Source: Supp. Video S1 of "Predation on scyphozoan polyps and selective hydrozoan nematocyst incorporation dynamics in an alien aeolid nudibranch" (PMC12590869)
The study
The authors collect aeolid nudibranchs (sea slugs) from eastern Mediterranean reefs, offer them various cnidarians in the laboratory, and examine their behaviour, their feeding, and whether prey nematocysts (stinging capsules) are found in their cerata (dorsal appendages).

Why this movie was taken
It is a close-up record of a Caloria militaris placed with scyphozoan (jellyfish) polyps, most likely Rhopilema nomadica. In these short-term trials, nudibranchs 1.5–2.5 cm long were starved for 72 h, then put in a 200 ml bowl of filtered seawater with a glass slide carrying polyps 1–2 mm in size, and watched under a dissecting microscope. Single colour view, no fluorescent marker. The large animal is the nudibranch; a black circle drawn on the image marks a small round object, presumably a polyp. No scale bar, clock or playback speed is given.

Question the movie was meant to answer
How does the nudibranch behave when it meets a polyp, and what happens to the polyp?

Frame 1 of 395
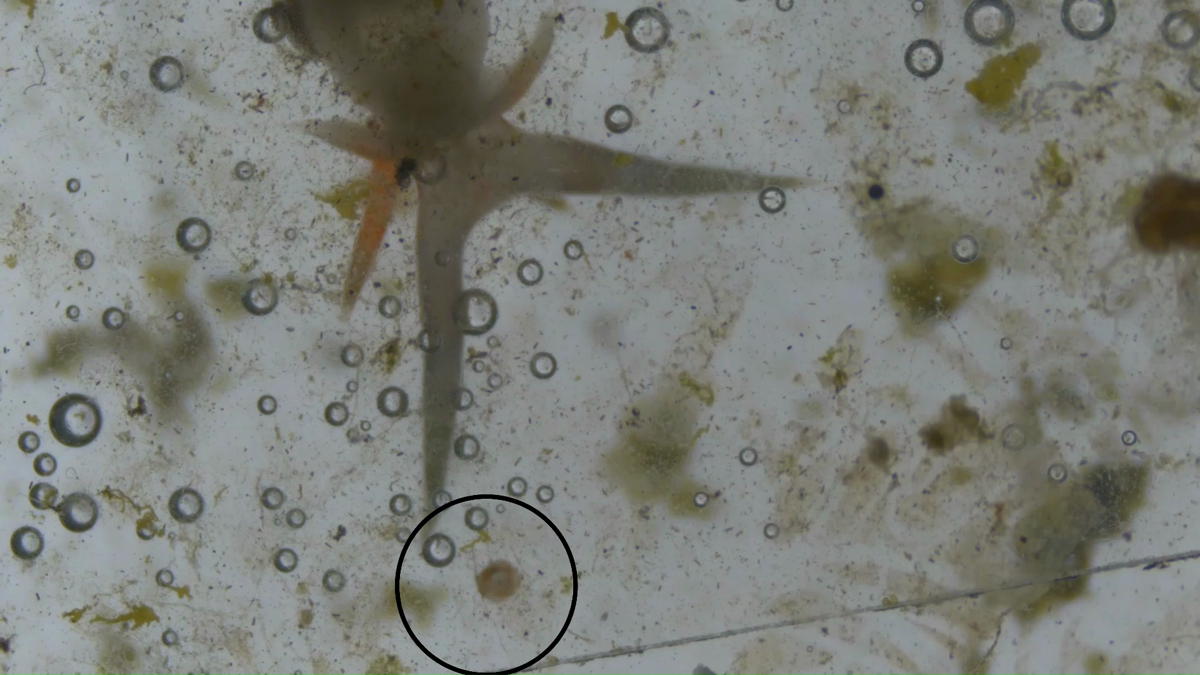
The nudibranch is a hungry predator at the searching stage, with its head close to a likely prey polyp but not visibly touching it. Aeolids see poorly and find cnidarians mainly by smell and touch: rhinophores sample waterborne odour, oral tentacles test surfaces, and the mouth behind them carries jaws and a radula. Here the animal stretches two long, tapering oral tentacles from its head, one out to the side and the other forward, its tip reaching the edge of the marked area. The shorter orange processes are probably rhinophores, and the paler ones beside the head may be tentacle-like foot corners.

The circled body is presumably a scyphozoan polyp, a small sac with a mouth ringed by stinging tentacles. It appears as a compact disc with a paler centre, perhaps the mouth seen end-on; no tentacles can be made out, so it may be contracted, and a resting cyst cannot be excluded.

In other aeolids, mucus and a protective gut lining limit sting damage, and some swallowed nematocysts are stored in the cerata. The trial asks whether contact leads this starved animal to bite, ignore or withdraw from the polyp. The extended tentacles fit exploration, but one frame cannot show that it has detected prey.

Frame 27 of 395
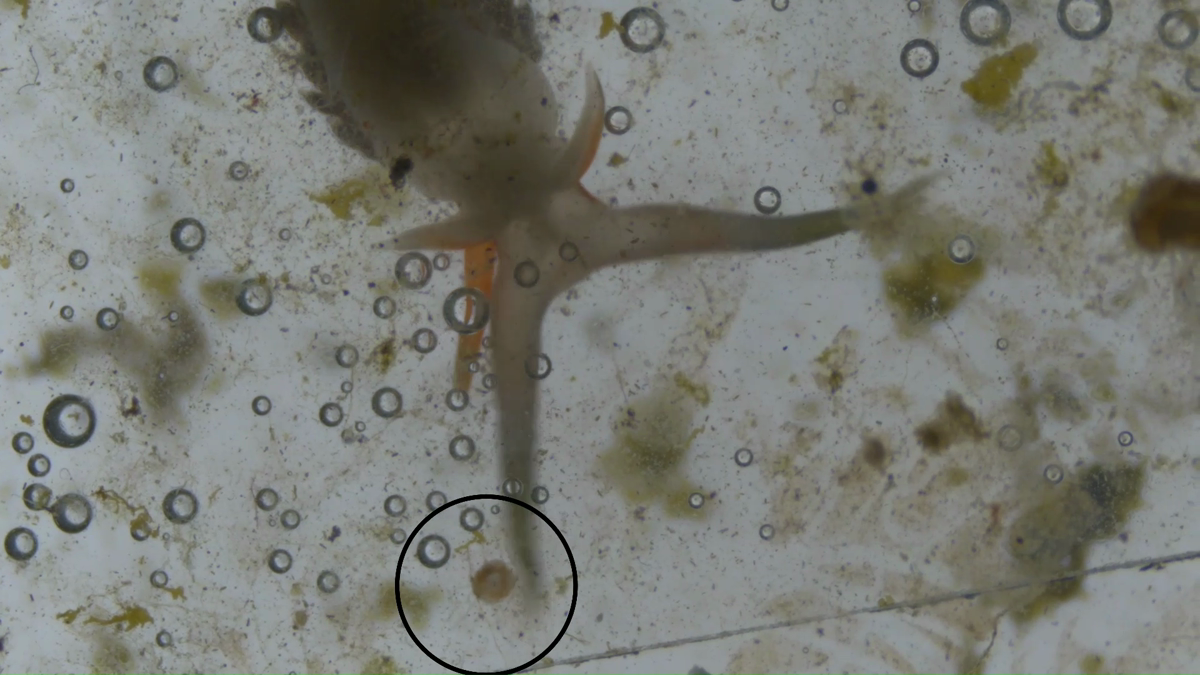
The nudibranch probes the polyp, recoils one tentacle, then probes again. The forward oral tentacle first lengthens until its tip lies beside the polyp, then abruptly shortens and curls back toward the head. It re-extends more slowly and ends with its tip on the polyp's other side. Meanwhile the opposite tentacle stays outstretched and the head shifts and moves slightly forward, so this is a local withdrawal rather than a whole-animal escape.

In gastropod tentacles, longitudinal muscles shorten the organ, while body-fluid pressure helps extend it again. The recoil probably followed touch, taste or a sting at the tip, but neither contact nor nematocyst discharge can be resolved, and spontaneous sampling could look similar. The quick return suggests that any sting was tolerable and that the animal is still investigating. The other tentacle also reaches a debris patch, so the search is not confined to the polyp. The polyp stays in place without a clear contraction, and no bite is visible.

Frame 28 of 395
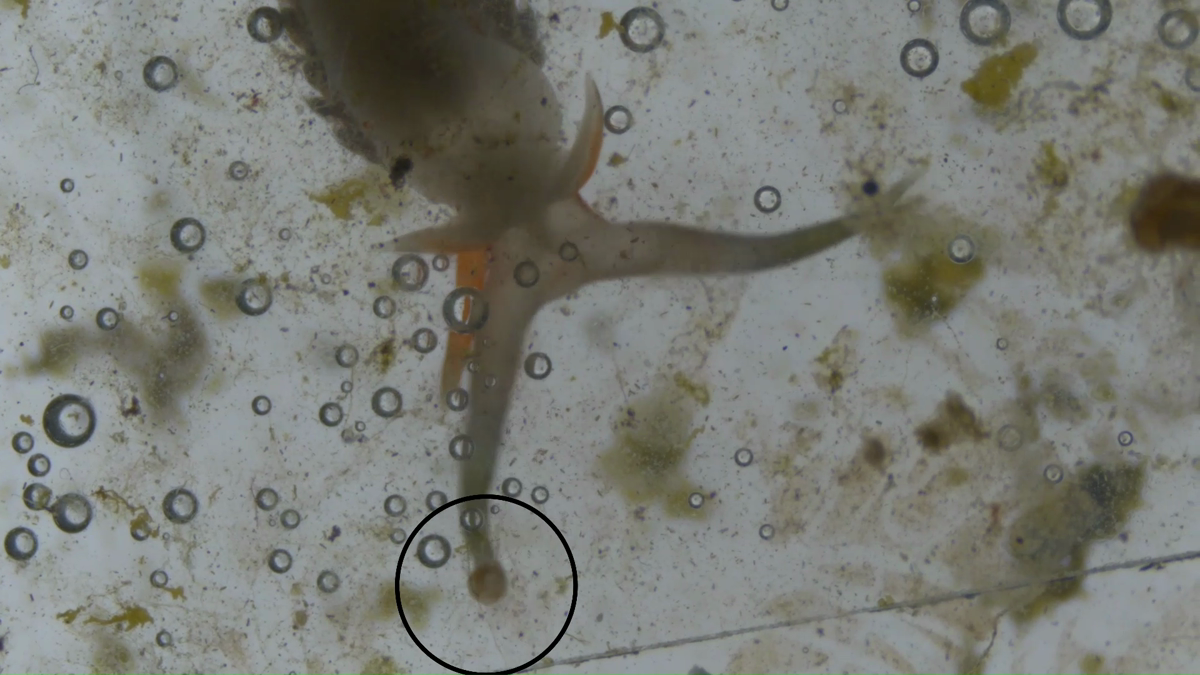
The nudibranch brings its forward oral tentacle directly onto the polyp, moving from probing alongside it to probable contact. In a single frame step the tentacle swings sideways, and its narrow end now meets the polyp and seems to overlap it, with no free tip visible beyond. Contact is the likeliest reading, although a tip passing just above or below the polyp would look similar from this angle.

A sideways swing with little shortening suggests that longitudinal muscle contracted more strongly on one side of the tentacle, whereas the earlier recoil shortened the whole organ. Sensory cells at the tip could now taste and feel the polyp's surface, and the polyp's nematocysts could be triggered, but neither event can be seen here. The tentacle has not recoiled so far. The polyp keeps its compact shape and place; its paler centre is less distinct, probably because the tip overlaps it. The mouth remains well away, so this is still inspection, not feeding.

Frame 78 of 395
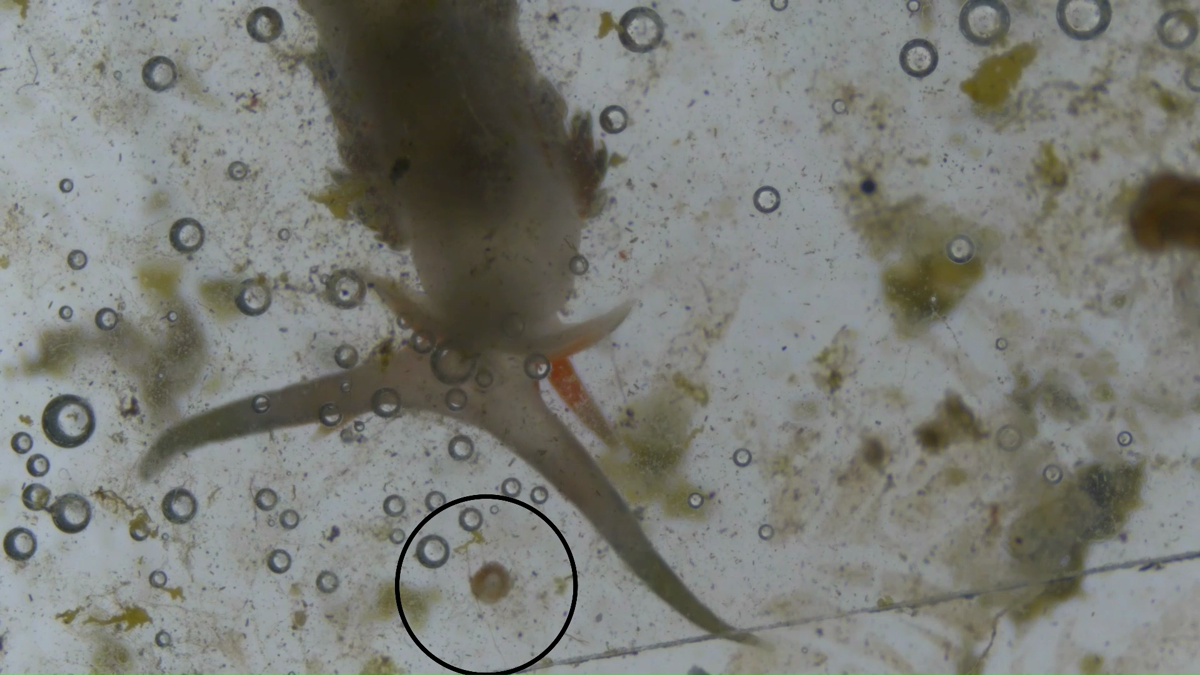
The nudibranch pulls its tentacle sharply off the polyp but keeps its body coming forward. Soon after the probable contact, the tentacle shortens into a curled stub beside the head, then unrolls more slowly and reaches out to the side, away from the polyp. A second recoil at the same target strengthens the case for a response to touch, taste or a sting, though no nematocyst discharge is visible.

Meanwhile the head glides steadily closer and the opposite tentacle sweeps forward past the polyp, so the two tentacles now straddle it with the polyp ahead of the head. Aeolids generally crawl on mucus using foot cilia, helped by muscle. The local reflex thus did not trigger whole-body retreat. The animal may be lining up its mouth, or simply crawling onward while sparing a sensitive tip.

The polyp remains in place, its paler centre clear again, with no visible damage; no bite has occurred.

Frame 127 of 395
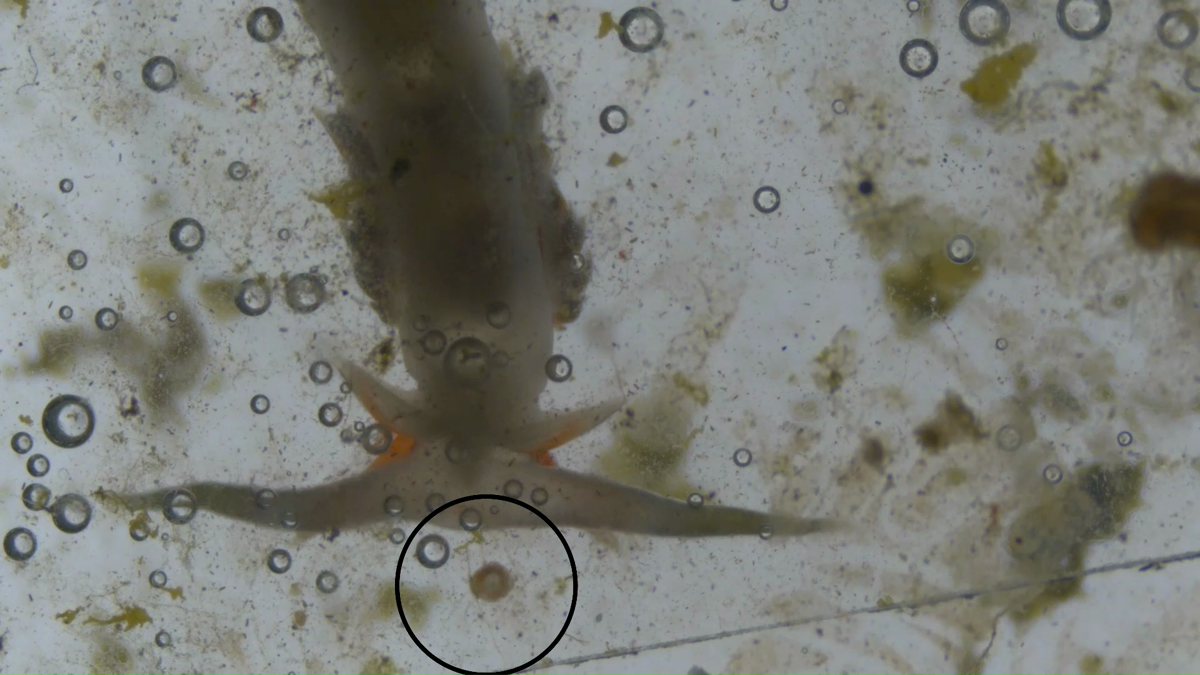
The nudibranch tests the polyp twice with its second oral tentacle, withdrawing sharply the first time and not the second, then spreads both tentacles and brings its head almost up to the prey. The tentacle first sweeps inward until it overlaps part of the polyp. Within a few frames it jerks away: in a single frame step it kinks near its base, shortens and swings outward. This resembles the other tentacle's recoils, so touch, taste or a sting could provoke withdrawal on either side, though no discharge is visible.

Still bent, the tentacle soon sweeps back and lies across the polyp for several frames. Against its dark surface, slender pale threads radiate from the polyp's rim. They are probably the polyp's own tentacles, almost invisible on the bright glass. If so, the prey is an extended, armed polyp rather than a cyst, and it touches the nudibranch. This time the tentacle swings away and re-extends without kinking, so contact does not always provoke strong withdrawal.

The head and neck region meanwhile advances and narrows, most clearly late, suggesting muscular elongation as well as gliding. The mouth, probably hidden between the tentacle bases, is nearing reach. The polyp remains in place and apparently intact; no bite is visible.

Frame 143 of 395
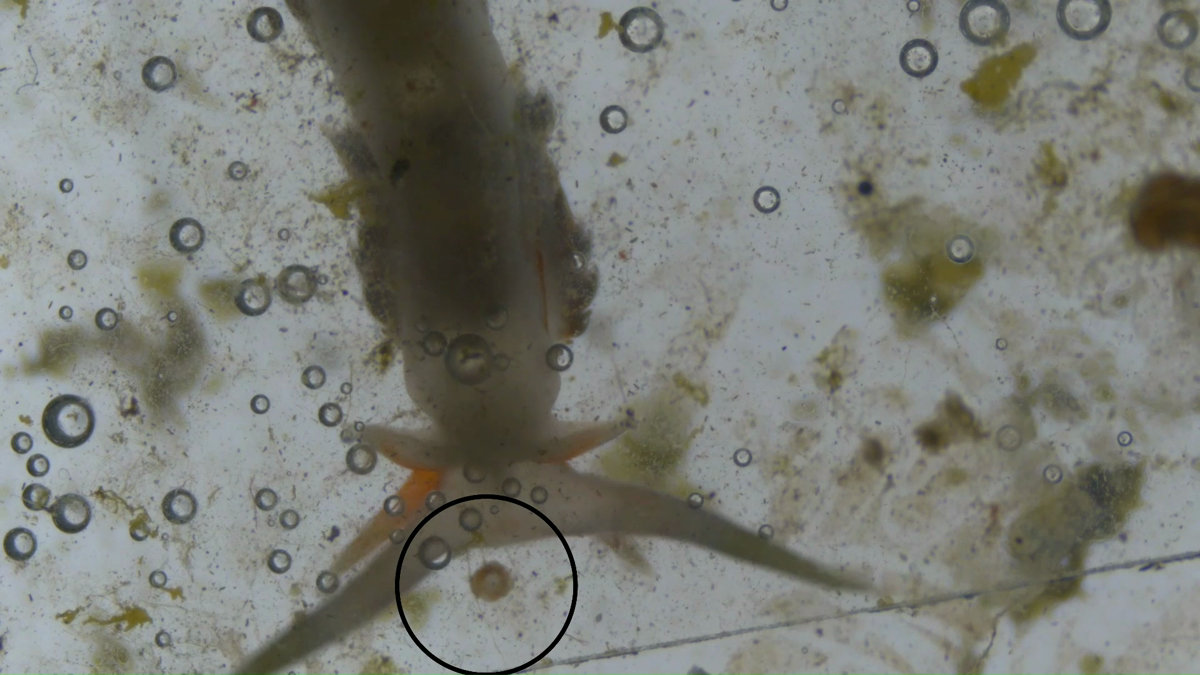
The nudibranch swings its two oral tentacles forward in turn, so one now reaches past the polyp and the other out to its level, while the head edges slightly closer. The second tentacle, the one that last lay across the polyp, sweeps forward first, then eases back outward as the tentacle that made the first recoils makes its larger sweep. Both stay long, so muscle on one side of each base is probably bending them rather than shortening them. Neither crosses the polyp, and no recoil follows, so this looks like alternating exploration of the ground ahead; it does not show that the animal is aiming a bite.

One orange rhinophore comes into view as the tentacle beside it moves, and may be sampling odour nearby. The pale foot corners lie over the rhinophore bases, suggesting a view from below, through the glass. The mouth would then be on the side facing us, yet no jaw opening or feeding movement can be made out. The polyp is unchanged, so closeness alone has not triggered a visible attack.

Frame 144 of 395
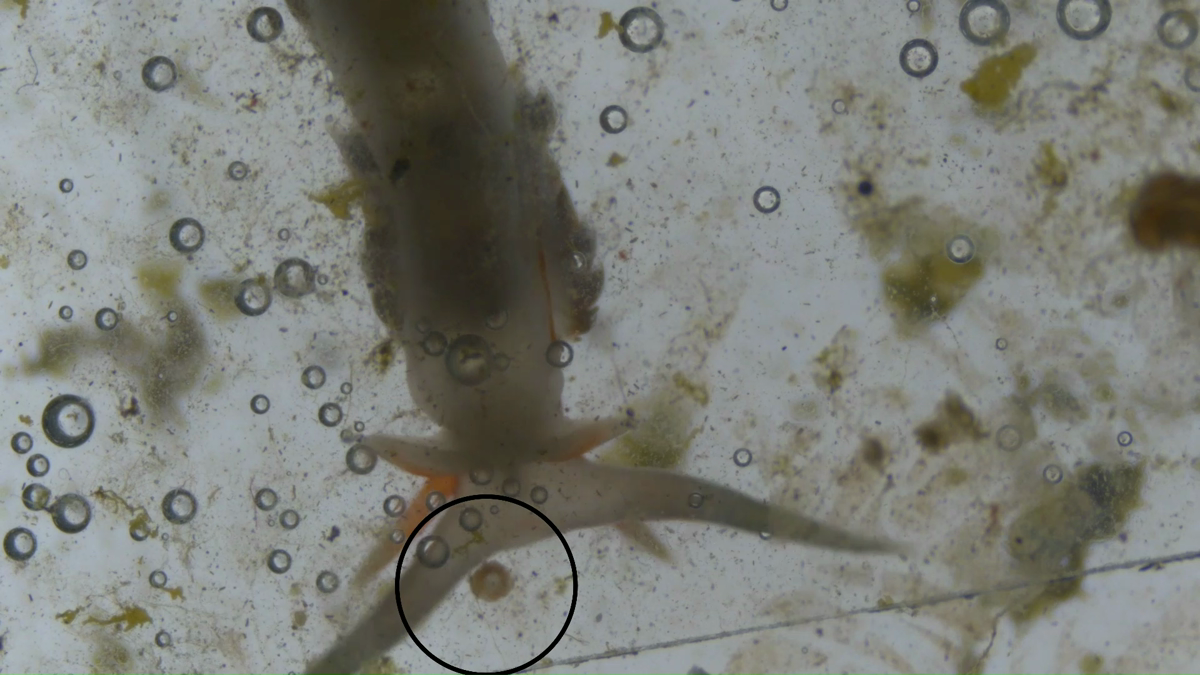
The nudibranch swings its head appendages to one side as a unit, bringing the base of one oral tentacle right beside the polyp. In this single frame step, the tentacle that made the first recoils sweeps inward until its edge nearly meets the polyp's rim, while the opposite one swings outward and back. The rhinophores shift the same way, but the trunk and foot corners barely move. This suggests a quick turn of the head, probably by stronger muscle contraction on one flank, rather than the separate tentacle sweeps seen before.

The second rhinophore's pale tip now shows more clearly beyond the opposite tentacle. Its partly hidden shaft supports the view from below.

Neither tentacle curls back. The turn could be a reaction to the polyp, an adjustment of mouth position or ordinary side-to-side searching; one step cannot separate these. The polyp stays fixed, with its outline and paler centre intact, and no mouth opening or bite is visible.

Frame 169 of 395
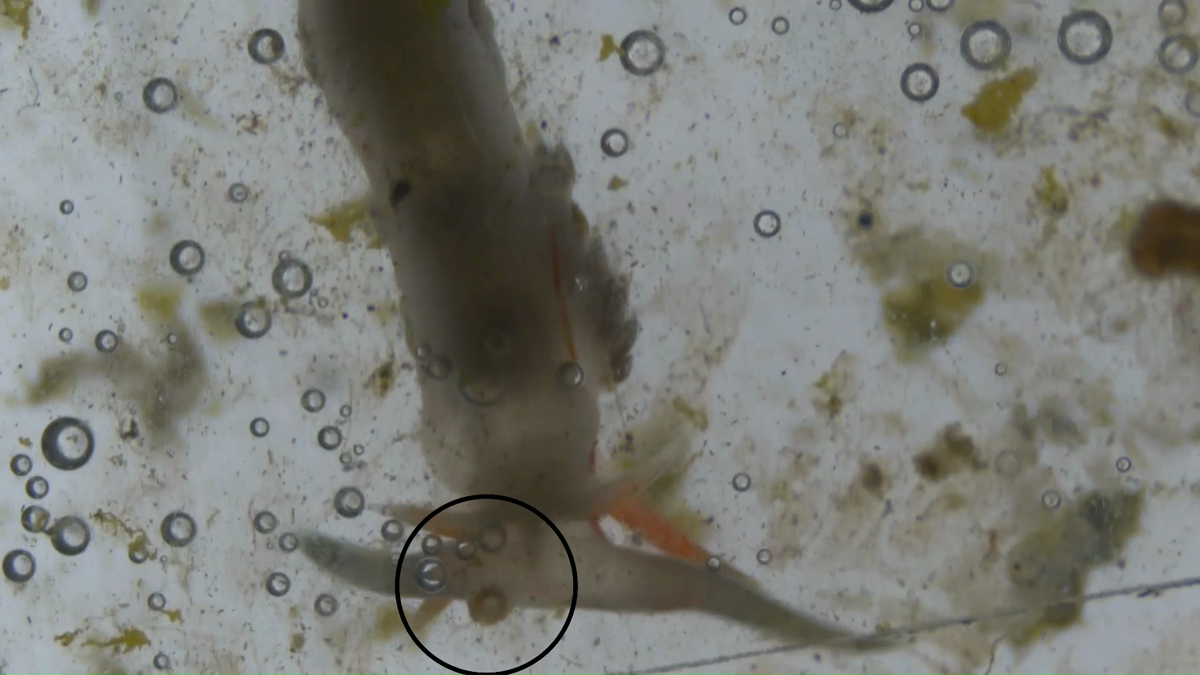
The nudibranch brings the front of its head over the polyp, placing the prey near where the mouth should be. The turn first carries on in the same direction: one orange rhinophore slips behind its tentacle, the other swings outward and emerges on the trunk side of its own, and the tentacle that made the first recoils moves farther in beside the polyp. That tentacle then eases outward again as the head creeps forward, until the head's front edge overlaps the polyp between the tentacle bases. Ciliary gliding with muscular extension and bending probably drives this. The turn was therefore a step in the approach, not the start of a retreat.

The same tentacle crosses or brushes the polyp's edge, then swings outward late in the interval. It now looks shorter and blunter than its partner, so some contraction is likely, but it does not curl up as before. This may be a milder response to touch, or may simply clear the way for the mouth.

The polyp stays attached, and its round outline shows sharply against the head, as expected if it sits on the glass between us and the animal's underside. Oral contact is now possible, but no jaw movement, bite or loss of tissue is visible.

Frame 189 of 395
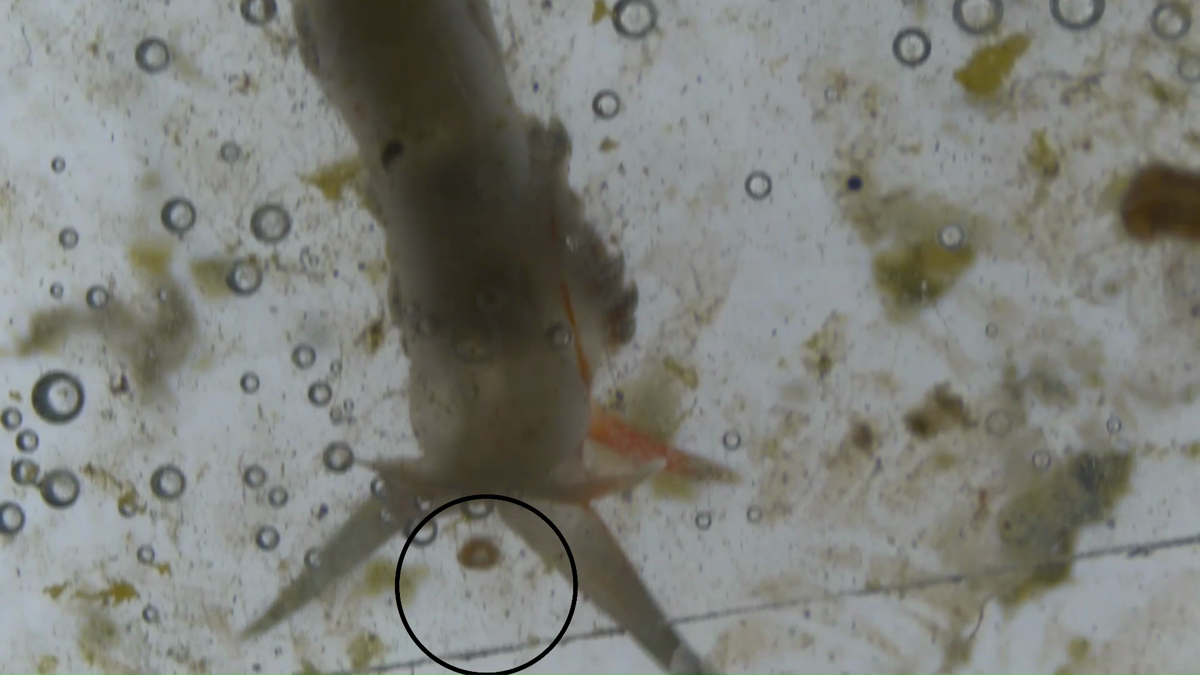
The nudibranch breaks off its close approach: it pulls the front of its head back from the polyp without retreating as a whole animal. The trunk and foot corners hardly move relative to the glass while the snout between the tentacle bases shortens or lifts, uncovering the polyp. Head retractor muscles could do this while the foot keeps its grip.

The tentacle that had looked blunt re-extends to full length, first curving backward, then both tentacles swing forward to flank the polyp. That recovery supports a brief contraction rather than damage, and suggests continued interest or searching rather than escape.

The polyp responds just as the snout leaves it. It flattens within a few frames, losing about a third of its length along the head-to-prey line while its width hardly changes. A bubble beside it stays round, so this is not a change of view. It has probably bent toward the departing head, or contracted; a faint fringe on that side may be its tentacles. By the end it begins to round up. A small bite cannot be excluded, but no jaw movement or torn tissue is visible. The nudibranch may have tasted and rejected it, been stung around the mouth, or simply repositioned; the frames do not separate these.

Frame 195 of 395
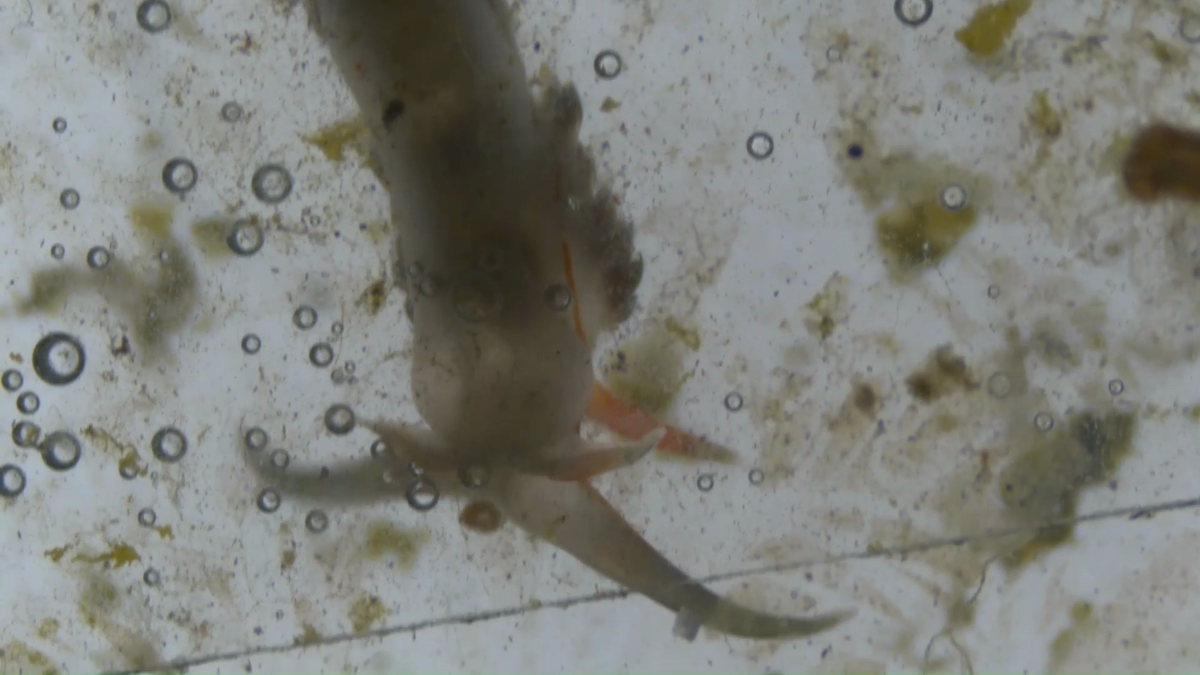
The nudibranch returns to the polyp: its head creeps forward again as both oral tentacles swing outward, until the front of the head lies at or just over the prey's near edge. The cerata and foot corner keep their places on the glass, so the snout is extended by muscle while the foot holds, rather than the whole animal crawling. The previous pullback was therefore only a pause, which weakens the idea of lasting rejection or a strongly deterrent sting.

One tentacle sweeps back in an arc, fastest near the end, and its tip hooks toward the trunk. The other swings outward less and curves at its tip. Neither collapses into a stub, so uneven contraction of their longitudinal muscles is more likely than a full recoil. Opening them may clear the way for the mouth, though it could be ordinary searching.

The polyp stays attached and rounds up almost to its earlier shape before the head reaches it again. Such quick recovery fits a relaxed bend or contraction and argues against a bite that removed much tissue. Lip contact is possible, but no bite can be seen.

